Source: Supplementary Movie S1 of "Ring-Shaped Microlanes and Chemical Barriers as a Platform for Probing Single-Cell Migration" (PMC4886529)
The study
The authors print ring-shaped fibronectin lanes (mean radius 50 µm, width 20 µm) surrounded by cell-repelling PLL-PEG, place single cells on them, and film for many hours to measure how cells migrate. Other experiments add a PEG gap to the lane, use a second cell line, or add a drug.

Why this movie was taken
It is the basic example of an untreated MDA-MB-436 breast cancer cell on a complete ring without a gap; its track is analysed in a figure. Single panel: phase contrast in grey, with the nucleus (Hoechst 33342) in blue. The two white circles are drawn on; they most likely mark the inner and outer edges of the lane, though the paper does not say so. 10x objective, one image every 10 min, clock in the frames from 00:00 h to 48:00 h. Scale bar 20 µm.

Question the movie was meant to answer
How does a single cell confined to the ring move over two days, in position, direction and speed, and what shape does it have as it does so?

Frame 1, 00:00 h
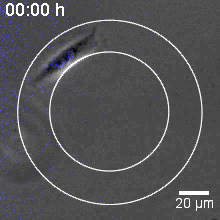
The system is one MDA-MB-436 breast cancer cell, a motile mesenchymal-like line, on a closed fibronectin track. In such cells, integrins grip fibronectin while actin polymerisation pushes a flat lamellipodium forward, and actomyosin contraction brings up the body and detaches the rear. PLL-PEG offers no such grip, so the cell should be held to the lane and have two main choices: clockwise or counterclockwise. With no dead end on the ring, any stop or reversal would have to come largely from the cell's own polarity being lost and rebuilt. The experiment asks how long a direction persists, how fast the cell travels and how its shape changes.

At 00:00 h the cell is already spread and elongated along the lane, about 55 µm long, or roughly a sixth of the ring. Its body spans the curve almost as a straight chord, with the middle nearer the inner border and both tips nearer the outer one, probably because cortical and stress-fibre tension resists bending. Weak, grainy Hoechst signal places the nucleus near mid-cell, apparently stretched along the same axis. Both ends taper, with only a faint hint of thin membrane beyond the clockwise tip. The cell is thus aligned, but its front and rear cannot yet be assigned, and one frame gives no direction or speed.

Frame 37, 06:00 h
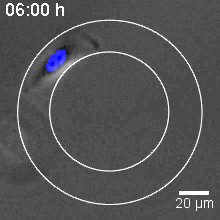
The cell migrates by building a front at one end, losing it and rebuilding it at the other, so it reverses twice and ends almost where it began. The nucleus travels clockwise about 30 µm in the first 2 h, has turned back by 3 h, runs counterclockwise about 40 µm until about 5 h, then returns about 10 µm. Hourly speed reaches roughly 20 µm/h, yet net displacement is only a few micrometres.

Shape follows direction: a thin lamella ending in a dark, probably ruffling edge leads clockwise at 1 h, counterclockwise at 4 h and clockwise again at 6 h, with a tapered tail opposite. At 3 h both ends carry thin membrane, suggesting rival fronts, probably Rac-driven actin, competing before one wins. No obstacle is visible on the lane, so the switches look spontaneous. The faint membrane at 00:00 h was thus probably the clockwise front. The stronger Hoechst signal probably reflects gradual dye uptake.

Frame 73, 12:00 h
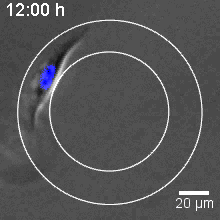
The cell has largely stalled and become stretched, probably because both ends hold the fibronectin and neither yields. Its clockwise ruffling front at 6 h has collapsed by 7 h, so that brief run failed. The nucleus then drifts about 6 µm counterclockwise, returns by 9 h, moves roughly 10 µm counterclockwise by 10 h and slows to a few micrometres over the last 2 h. Net displacement is about 12 µm counterclockwise, clearly slower than the earlier bursts.

From 10 h the clockwise end narrows into a long tail, while faint, thin membrane lies ahead of the nucleus on the counterclockwise side, suggesting a weak front there. The dense body lengthens from about 55 to 75 µm, its edge pulled taut against the inner border. Advance without matching tail release would stretch the cell this way: probably persistent rear adhesions under actomyosin tension, though rival protrusions at both ends could also explain it.

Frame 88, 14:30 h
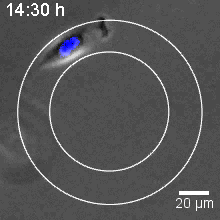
The cell breaks its tug-of-war by letting go at the counterclockwise end, and reverses again. Both tips look dark at 12:20 h as the nucleus jumps about 11 µm clockwise. It then slides back about 18 µm by 13:20 h while the counterclockwise end extends about 20 µm, stretching the cell to roughly 80 µm. The clockwise tip stays nearly fixed until 13:00 h while it thins to a thread, which suggests persistent adhesions; by 13:10 h it has pulled in about 12 µm.

By 13:20 h that former tail has pushed out again with a dark, probably ruffling edge, so front identity is already switching. The counterclockwise end then pulls in nearly 30 µm within 20 min, and the nucleus runs about 33 µm clockwise by 14:30 h, fastest in the first 40 min. This order suggests that weakened adhesions released stored tension, with myosin contraction helping the recoil. The front meanwhile gains nearly 20 µm, about half of it in the first 20 min, so actin-driven protrusion probably contributes from the start. The cell ends about 50 µm long, with a broad clockwise lamella and a short tail.

The quick excursion at 12:20 h shows that the earlier hourly speeds are probably underestimates.

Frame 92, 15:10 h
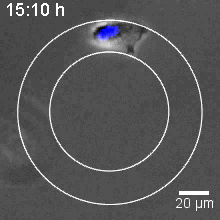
The cell turns its recoil into a true directed run, with front, body and rear now all advancing together. The nucleus moves clockwise about 27 µm in 40 min, covering 5–8 µm in each 10 min, or roughly 40 µm/h. The leading edge gains about 20 µm, so stored tension alone can no longer explain the movement; actin-driven protrusion onto new fibronectin probably sustains it.

The lamella broadens as it advances and nearly spans the lane by 15:00 h, its outer side leading. Its margins then darken close to both borders, probably as ruffles or folded membrane where PLL-PEG denies further grip.

The tail retracts faster than the front advances, about 9 µm per 10 min, and rounds off by 15:00 h. The cell therefore shortens from about 54 to 38 µm, with the nucleus toward the rear. This compact shape suggests efficient release of rear adhesions, probably with myosin contraction there, and contrasts with the earlier stretched, stalled state.

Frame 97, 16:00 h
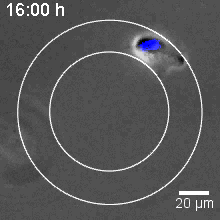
The cell holds its polarity and keeps gliding clockwise in a nearly steady state. Its nucleus covers about 29 µm in 50 min, or 5–7 µm in each 10 min (roughly 35 µm/h). Front and rear each cover a similar distance, so the cell stays about 36 µm long: protrusion and retraction balance, probably with actin assembly ahead and myosin-driven contraction behind. Since 13:20 h the nucleus has gone roughly 90 µm without reversing, its longest run so far.

Rear release is not perfectly smooth. At 15:20 h the rear draws into a short spike whose tip has not moved while the nucleus advances, probably held by a last adhesion; by 15:30 h it has pulled in about 11 µm and is rounded again. Quick detachment may help spare the cell another stalled, stretched phase.

The front stays broad, with dark margins at both borders until 15:40 h. The inner one then fades and the outer one dominates, suggesting that ruffling shifts to the outer side, although faint lamella persists inward.

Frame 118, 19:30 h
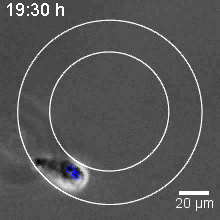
The cell keeps one polarity axis and glides clockwise halfway around the ring, with its lamella always ahead and nucleus toward the rear. The nucleus covers about 155 µm in 3.5 h, averaging 45 µm/h and slightly faster than before, bringing the run since 13:20 h to roughly 250 µm, about four-fifths of a lap. Probably, front actin assembly and rear contractility reinforce each other, suppressing a rival front.

The front remodels without losing direction: its edge spans the lane at 16:40 and 19:00 h, but tapers to one dark tip at 17:10 and 19:30 h. The outer-side bias at 16:00 h was therefore transient, and changing shape need not mean reversal.

At 18:20 h the rear stretches into a spike and the cell reaches about 48 µm; by 19:00 h it is rounded again and about 36 µm long, supporting release of a lagging adhesion. The patchier Hoechst signal is probably dimming or defocus, not nuclear breakup, since migration continues normally.

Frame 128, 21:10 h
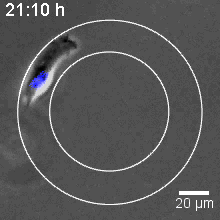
The cell stretches without losing polarity and keeps running clockwise, because its front goes on advancing while its rear lags and then lets go. The nucleus covers about 72 µm in 100 min (roughly 43 µm/h), bringing the run since 13:20 h to about one full lap.

By 19:50 h the single leading tip has become two dark, probably ruffling prongs, one along each border. Both advance, the inner one leading, and by 20:20 h one dark edge spans much of the lane. Probably two actin-rich zones merged or the membrane between them caught up; sharing a direction, they never compete as opposite fronts do.

From 20:00 to 20:30 h the tail tip stays put, probably held by adhesions, and thins to a thread as the cell lengthens to about 77 µm and the nucleus advances at only about 30 µm/h. The tip then snaps in about 20 µm by 20:40 h and goes on retracting about 10 µm per 10 min, while the nucleus moves at roughly 65 µm/h until 21:00 h, consistent with rear adhesions acting as a brake.

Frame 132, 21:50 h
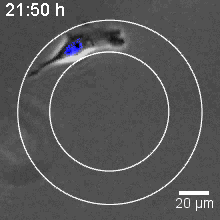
The cell repeats its stretch-and-release cycle without losing polarity, which again points to rear adhesions as the brake on its run. From 21:10 to 21:30 h the tail tip stays almost fixed at the outer border while the front advances about 18 µm, so the cell lengthens from about 50 to 70 µm and its rear draws into a thin tail. The nucleus meanwhile manages only 5–6 µm per 10 min. The tip then gives way, pulling in about 15 µm by 21:40 h, and the nucleus jumps to about 10 µm per 10 min.

In the last 10 min the front slows to about 5 µm while the nucleus keeps its pace, suggesting that released tension and myosin contraction, rather than new protrusion alone, carry it forward. Release is incomplete: a slender tail remains at 21:50 h and the cell is still about 67 µm long.

The front narrows to a compact dark tip by 21:40 h, then broadens again, probably through local ruffle turnover. The clockwise run has now passed one full lap.

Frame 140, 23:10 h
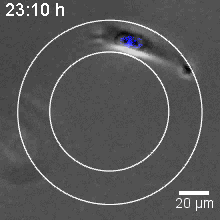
The cell still runs clockwise but more slowly, because its tail holds for longer and the front keeps stretching it before letting go. The leftover tail first snaps in, its tip moving about 25 µm between 21:50 and 22:00 h. This shortens the cell to about 48 µm as the nucleus advances about 8 µm.

From 22:00 to 22:40 h a new tapered rear barely moves while the front gains roughly 27 µm, stretching the cell to about 75 µm and slowing the nucleus to about 25 µm/h. By 23:00 h the rear has pulled in nearly 20 µm and the nucleus moves at about 38 µm/h, again consistent with adhesions acting as the brake.

This release relaxes the cell only slightly, to about 70 µm. By 23:10 h the front has narrowed to a compact dark tip on the outer border and both ends have slowed. Short, faint prongs at the blunt rear are probably retraction fibres, though a weak rival protrusion cannot be excluded.

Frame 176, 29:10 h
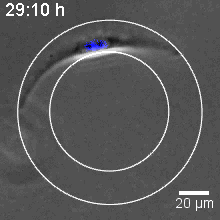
The cell ends its long clockwise run, reverses, and then stalls in its most stretched state so far. By 24:10 h the front has pulled out about 20 µm to a thin tip, but the nucleus has followed only about 10 µm. At 24:40 h a dark, probably ruffling tip sprouts from the old rear, near the inner border, while the former front thins and draws back. The nucleus stays put for about another hour, so the ends switch roles well before the body moves.

The new front advances about 25 µm per hour, while the nucleus moves some 35 µm counterclockwise, nearly all between 25:40 and 26:50 h (about 30 µm/h). After about 26:30 h, however, the clockwise end stops retracting and even creeps outward again. The cell reaches about 120 µm, over a third of the ring, with both tips thin and the nucleus wavering by only 5–7 µm.

This renewed tug-of-war probably reflects strong adhesions at both ends, with neither front dominant. The prongs at 23:10 h gained no ground for well over an hour before the new tip formed, which fits retraction fibres better than an early rival protrusion.

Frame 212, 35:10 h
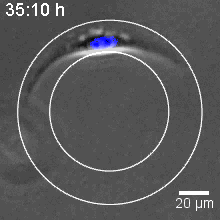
The cell stays caught between two adherent ends, but the stall is dynamic: dominance passes back and forth and the nucleus follows whichever end briefly wins. The cell remains about 110–120 µm long for all 6 h.

The nucleus creeps about 5 µm clockwise by 31:10 h and jumps about 9 µm counterclockwise by 32:10 h, when the clockwise tip withdraws some 15 µm and the other end spreads. It barely moves in the next hour, then returns about 12 µm by 35:10 h as the clockwise tip re-extends with a dark, probably ruffling edge at 34:10 h and the opposite end draws back. Net displacement is only about 6 µm clockwise. Probably each retraction stops once remaining adhesions catch, so neither end detaches enough for a recoil like that before 14:30 h.

Bright granules become conspicuous on the outer side of the nucleus from 32:10 h, as they were in the stall before 12:00 h; they are possibly vesicles or lipid droplets. The fuller Hoechst signal only regains the area it had then, about 130 µm², so it probably reflects better focus or a flatter nucleus rather than dye uptake or nuclear growth.

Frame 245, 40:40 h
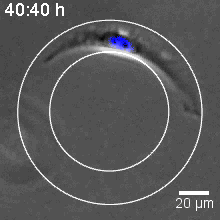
The stalemate tips toward the clockwise end, which resumes sustained protrusion and probably loads the opposite adhesions until they begin to yield. The nucleus first only wavers: about 3 µm clockwise by 36:00 h, a pause, then 5 µm back by 38:00 h. The clockwise tip carries a dark, probably ruffling edge at 38:00 and 38:50 h and has advanced about 30 µm by 40:40 h.

The counterclockwise end holds at first, giving only slightly, so the cell stretches from about 120 to 130 µm by 39:40 h; that end then withdraws roughly 14 µm in the last hour as a thin tail. The nucleus follows about 14 µm clockwise from 38:00 h, with no snap like that before 14:30 h. This suggests gradual adhesion turnover rather than abrupt detachment, and polarity being rebuilt: the front leads and the nucleus lags.

The nucleus has not enlarged and the cell has not rounded up, so nothing points to approaching division.

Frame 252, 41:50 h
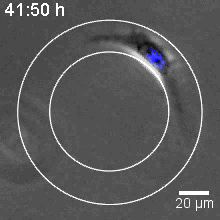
The cell breaks its long stalemate: the rear adhesions finally give way and its slow clockwise creep becomes a run. Until 41:20 h the counterclockwise tip is still held near its 40:40 h position, while the front advances about 13 µm and stretches the cell to roughly 135 µm. The tail then pulls in about 30 µm in 20 min, so the gradual adhesion turnover I suggested at 40:40 h ends in abrupt release.

The nucleus moves in steps: about 2 µm per 10 min at first, 8–9 µm between 41:00 and 41:20 h, only 3 µm per 10 min during the main tail recoil, then about 10 µm by 41:50 h. The rear thus recoils before the nucleus catches up, and the body becomes denser around it, probably as retracted cytoplasm gathers and myosin contraction pushes it forward.

A dark, hooked, probably ruffling edge at 41:30 h marks active protrusion, but the front then gains little. At about 110 µm, the cell remains stretched, so only part of the tension has probably been released.

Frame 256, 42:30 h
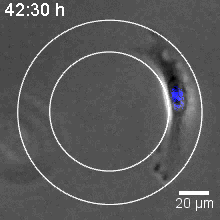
The cell turns its breakaway into a sustained clockwise run, with the front rebuilt before the rear lets go. By 42:00 h the faint leading end has become a broad, dark-rimmed lamella spanning most of the lane, then gains about 6–7 µm per 10 min. Its rim crumples into compact dark spots by 42:20 h, probably ruffles at the remaining sites of strong actin activity.

The nucleus covers about 31 µm in 40 min (roughly 45 µm/h), but its largest step, about 10 µm, comes first, while the tail tip still barely moves. The tail then recoils about 11 µm and another 24 µm by 42:20 h, as the nucleus slows to about 6 µm per 10 min. This qualifies my simple brake idea: forward traction or contraction within the body can move the nucleus before the rear detaches.

The cell shortens from about 110 to 90 µm by 42:20 h. Its rear then fans into faint prongs, possibly retraction fibres or weak respreading.

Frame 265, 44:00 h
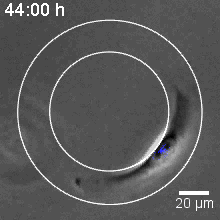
The cell keeps its clockwise polarity, but front and rear no longer move in step, so it stretches again before releasing its tail. The front advances about 56 µm in 90 min and keeps rebuilding a dark, probably ruffling edge, while the nucleus covers only about 40 µm (roughly 27 µm/h).

The rear pulls in nearly 20 µm by 43:00 h, then carries small dark edges and creeps back several micrometres. Probably a weak rival protrusion re-anchors it, since it then holds until 43:40 h while the cell lengthens from about 100 to 125 µm. Over the next 20 min it recoils roughly 25 µm.

Nuclear movement is again decoupled from rear release: the nucleus advances about 15 µm between 43:20 and 43:40 h with the tail still anchored, then barely moves during the recoil. This further weakens the simple brake idea. Probably traction from the front, or contraction ahead of the nucleus, pulls it forward, whereas the recoil mainly gathers cytoplasm behind it.

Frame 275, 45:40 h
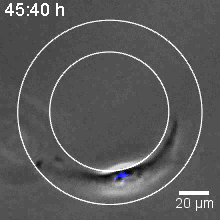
The cell keeps running clockwise by first building tension between two adherent ends and then bringing front, body and rear back into step. Over 100 min the nucleus covers about 38 µm (roughly 23 µm/h), unevenly. It barely moves until 44:20 h, while the rear re-extends short dark prongs, probably the same weak rival protrusion, and the cell stretches to about 135 µm. It then jumps about 9 µm in 10 min with the rear still largely anchored, and pauses until 44:50 h.

During the pause the front also stalls and the body straightens, its edge bridging across the inner border over the repellent surface. This supports strong end-to-end tension. A ruffle-like fold on the outer flank at 44:30 h is gone 20 min later, so side protrusions do not persist.

In the last 20 min the front gains about 11 µm, the nucleus 12 µm and the thin tail recoils about 17 µm. Here rear release does accompany nuclear advance, so the coupling seems variable. The cell is again about 120 µm long, with dark leading edges near both borders.

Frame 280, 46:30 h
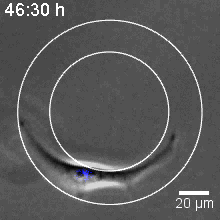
The cell keeps running clockwise by lengthening first and then shifting its body, because its front protrudes faster than its rear lets go. The front gains about 30 µm in 50 min, mostly 6–8 µm per 10 min, while the nucleus follows about 25 µm (roughly 30 µm/h). The two dark leading edges become one hooked edge by 45:50 h and then a compact tip along the outer border, suggesting that ruffling activity has concentrated there.

The rear pulls in about 10 µm at first but thinly re-extends by 46:10 h, probably through another weak rival protrusion, although faint membrane left in place could look similar. The cell thus reaches about 140 µm, and the nucleus slows to 1–2 µm by 46:20 h. In the last 10 min the rear retracts again and the nucleus jumps about 7 µm, while the front adds only 3–4 µm. This favours contraction plus rear release for that step. The body's taut edge, bridging the inner border, supports high remaining tension.

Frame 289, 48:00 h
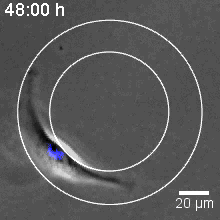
The cell ends the movie by overcoming one last pull at its rear, keeping its clockwise polarity while stretched across nearly half the ring. Its rear first draws in about 20 µm, then re-extends some 17 µm by 47:30 h, probably through another rival protrusion, as the front gains about 26 µm and stalls. At about 150 µm, the cell is now at its longest.

The nucleus jumps about 9 µm in the first 10 min, then hovers for an hour, slipping briefly back about 5 µm as the rear re-extends. The tail then recoils nearly 40 µm between 47:40 and 48:00 h and the nucleus advances about 15 µm, while the front adds only about 4 µm. This favours stored tension and contraction, not new protrusion, as the immediate drive.

Over two days, the cell alternates reversals and long stalls with two persistent clockwise runs. It ran most steadily when compact; stretching often came with pauses and jumps.

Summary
A single cell moves on a closed adhesive lane by choosing one end as front. It extends a lamella there, pulls the nucleus along and releases the opposite end. With no dead end, its direction depends largely on how well that polarity holds. From 00:00 to 06:00 h the front switched ends repeatedly with little net gain, and by 12:00 h the cell was stretched and nearly stalled. After 13:20 h the counterclockwise end let go, starting a clockwise run of roughly 1¼ laps by 23:10 h. At 24:40 h a new front sprouted from the old rear; the nucleus followed about an hour later, moving some 35 µm counterclockwise. The cell then stayed held at both ends, about 110–130 µm long, with its nucleus wavering. From 38:00 h the clockwise end won gradually. Abrupt rear release after 41:20 h turned this creep into a run, which continued unevenly to 48:00 h. The shape and timing fit competition between actin-driven fronts, adhesions and contractile tension, but no molecule in that machinery was labelled.

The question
The movie answers this clearly for one cell, but cannot show what is typical. The nucleus made a net clockwise journey of roughly 1¾ laps, interrupted by reversals and stalls, and the cell stayed on the ring. Nuclear speed ranged from almost no net movement (27–38 h, within about 20 µm) to about 45 µm/h (16:00–19:30 h), with brief steps equivalent to 60–75 µm/h. The second run was slower, about 25 µm/h from 42:30 to 48:00 h. Shape varied from compact, about 36 µm long with a broad lamella (16:00 h), through tapered (23:10 h), to a curved spindle of about 150 µm late on. The alternation of runs and rests is clear, but steps under about 3 µm are uncertain where the Hoechst signal is patchy.

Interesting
1. The cell ran most steadily when compact and paused or jumped when stretched: it moved about 35 µm/h at its shortest but only 10–15 µm/h on average beyond about 80 µm. In other cells on lanes, too, short ones tend to be fast and long ones slow (PMC11062138). Short length may help front and rear coordinate, but slow polarity could equally cause stretching, and the stretched second run still averaged 25 µm/h. The association is fairly clear here; causation is uncertain. Many cells, controlled lane adhesiveness and paxillin and myosin reporters could test it.

2. The nucleus sometimes advanced while the rear stayed anchored (43:20–43:40 h) and barely moved during the following recoil. Forward traction or contraction ahead of it may pull it. The decoupling is fairly secure, the mechanism is a guess; disrupting LINC complexes, or local laser cuts ahead of and behind the nucleus, could separate these.

3. The cell did not divide in 48 h, and became longer overall. It may be growing, cycling slowly or stressed by Hoechst and illumination; stronger spreading alone could also lengthen it. Absence of division is clear, the cause is not. A cell-cycle reporter, volume measurements and dye-free, low-light controls would help.

